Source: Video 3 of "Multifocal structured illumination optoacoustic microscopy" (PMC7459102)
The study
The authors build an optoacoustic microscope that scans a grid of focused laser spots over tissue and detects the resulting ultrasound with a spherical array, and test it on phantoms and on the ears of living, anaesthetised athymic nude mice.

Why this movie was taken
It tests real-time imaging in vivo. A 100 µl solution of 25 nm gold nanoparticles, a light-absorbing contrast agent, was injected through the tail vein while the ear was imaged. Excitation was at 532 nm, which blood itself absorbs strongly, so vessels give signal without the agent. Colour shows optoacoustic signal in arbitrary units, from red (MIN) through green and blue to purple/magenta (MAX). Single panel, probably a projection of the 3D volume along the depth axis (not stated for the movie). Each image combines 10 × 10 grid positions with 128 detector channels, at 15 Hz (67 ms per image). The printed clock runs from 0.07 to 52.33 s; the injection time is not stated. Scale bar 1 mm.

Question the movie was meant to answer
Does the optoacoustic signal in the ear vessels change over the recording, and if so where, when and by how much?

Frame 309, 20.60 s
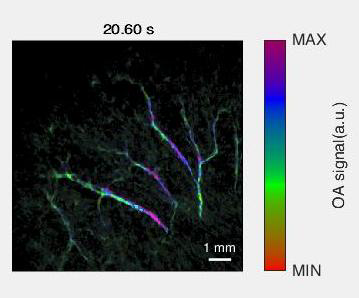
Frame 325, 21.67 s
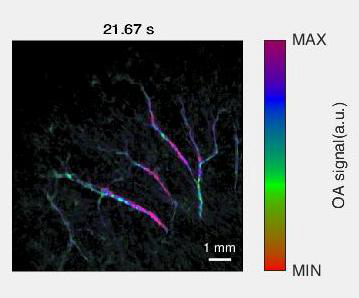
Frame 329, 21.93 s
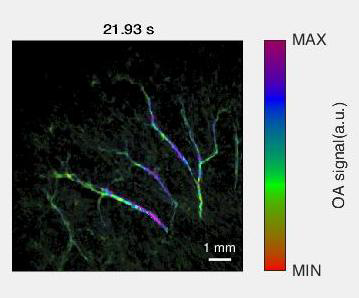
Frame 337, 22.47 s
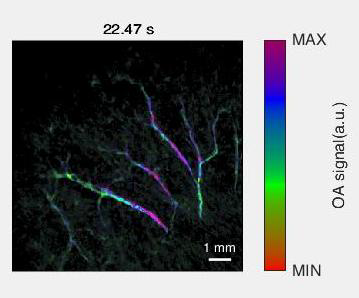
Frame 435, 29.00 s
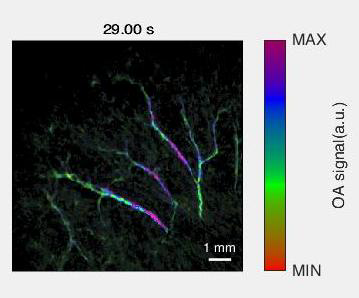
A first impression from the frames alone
Two segments in series along one vessel part company: the bend keeps its gain while the inner half loses it. Seen: at 0.07 to 3.00 s the bend is no stronger than the inner half. From about 20 s the bend sits near the top of the scale and stays there even in troughs (35.80, 42.07, 43.27, 50.73 s), when the inner half drops to merely high values. Between them a short stretch stays clearly lower. Established: plasma-borne gold, once mixed, should be at nearly the same concentration along a few millimetres of one unbranched vessel. Inference: the lasting surplus cannot be gold concentration alone. Local focus or light delivery, local haematocrit or calibre at the bend, crossing of a second vessel, or gold held at the wall of the bend could add to it. The notes treated the long branch mostly through its inner half, so they missed that its bend behaves like the middle tree.

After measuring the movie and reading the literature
One vessel's bend keeps its signal; neighbouring stretches fade
In one recording of a mouse ear after a gold-particle injection, the bend of one vessel kept most of its rise in displayed signal while the inner half lost most of its own, but the gap is small, each part of it turns up between stretches of other vessels too, and its cause is untested.

What would decide the cause could not be done: raw volumes, pulse energy, depth-resolved traces and a saline control are not available. What follows describes one vessel in one mouse, and the mechanism is untested.

The long vessel of this ear bends sharply partway along. The first reader noticed that after about 20 s the bend stays high while the inner half drops back. I converted colour to position on the movie's own bar and followed each stretch.

The split is real in the display but smaller and later than described. At 20-30 s the two are equal (difference 0.001; bend higher in 43 of 79 frames). At 40-52 s they differ by 0.066, with the bend higher in 85 of 93. In the four named troughs the inner half reads lower every time, but the bend sinks too, to 0.76-0.86. With flicker common to the frame removed, the bend ends 0.095 above its early level and the inner half 0.018. Moving the measured regions never reversed it, in 27 of 27 trials.

Clipping does not make it: at most 5% of bend pixels are near maximum, and the bend follows flicker with a gain of 0.92, while the saturated lower trunk falls to 0.35. A smooth left-to-right drift in tissue is too small.

Several results count against a special bend. Among 83 pairs of stretches in other vessels, 12 split as widely from middle to late, 17 from early to late, and 3 on both. The neighbouring right-hand tree loses signal as well. The inner half wanders, with dips near 11, 36 and 42 s, and was climbing again at the end. Motion could not be checked, because displayed brightness is mostly a fixed picture. Colour is not plain signal strength either: at sig 1 the movie climbs where the paper's own plot falls. Amounts of gold cannot be read from it.

A fine map shows about 0.7 mm at the bend keeping 89% or more of its gain, the stretch just outside keeping about half, and the inner half 38% or less. I infer that well-mixed gold in plasma would not easily give this. Local focus or light, overlap with a faint twig or local blood content could. Calibre change is less likely, since ear arterioles seldom constrict under anaesthesia.

The paper reports differing dynamics between vessels, and Fig. 3i plots both shapes elsewhere. What is left as new is that two stretches of one vessel differ likewise: a small, ordinary addition.

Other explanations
1. Slow unrelated wandering of segments, with these two picked because they differ (about 15%). FOR: 12 and 17 of 83 other pairs split as much; equality at 20-30 s; inner dips near 11, 36 and 42 s and was climbing at 52 s; my windows were chosen after seeing the trace. AGAINST: 3 of 83 on both measures; intervals exclude zero after 30 s, though they treat one recording.
2. Display scale or clipping alone (about 10%). FOR: dark tissue sits mid-scale and flicker adds about equally to weak and strong regions; at sig 1 the movie stays high where Fig. 3i falls. AGAINST: few bend pixels near MAX and near-full gain; the stretch just past the bend, well below MAX at about 0.6-0.7, also keeps its gain; at equal inner values (0.72-0.78) the bend reads 0.736 early and 0.828 late.
3. Gold held at the wall (about 4%). FOR: local and still raised at the end. AGAINST: no control or later image; the bend follows frame-wide flicker.
4. Arrival or washout differing in series (about 6%). FOR: Fig. 3i shows both time courses in other vessels. AGAINST: the kept stretch lies between stretches that keep less.
5. Whole-frame movement: untestable. Registration gave zero shift, but displayed brightness is mostly a static pattern (background correlation 0.78).

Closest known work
Nearest, opened: PMC7459102 (source). Same recording, both time courses reported for different vessels. Left as new: only that two stretches of one vessel differ in the same way, n = 1.
PMC4188025 (passages opened): mouse ear arterioles show spontaneous constrictions, but rare under anaesthesia and spatially uniform along the arteriole; no absorber. Weakens calibre as the cause.
PMC11950213 (passages opened): optoacoustic signals are nonlinear in light fluence; a general caution, with no vessel time course in those passages.
PMC5712576 (search abstract only): hardened red cells travel near arteriole walls; not gold, no bend.
Seven searches listed no paper on two stretches of one vessel diverging after an injected absorber; search covers titles and abstracts only.

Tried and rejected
Clipping as sole cause: rejected; the gain test found a visible case, the saturated lower trunk (0.35). Frame-wide flicker: subtracted, split remains. Local tissue reference: split remains, smaller. Smooth field gradient: too small here. Region placement: sign kept in 27 of 27. Uniqueness: NOT supported on either measure alone (12 and 17 of 83 other pairs). Whole-frame drift: untestable. My own earlier account of a 0.45 mm island with both flanks losing most: dropped after a check.

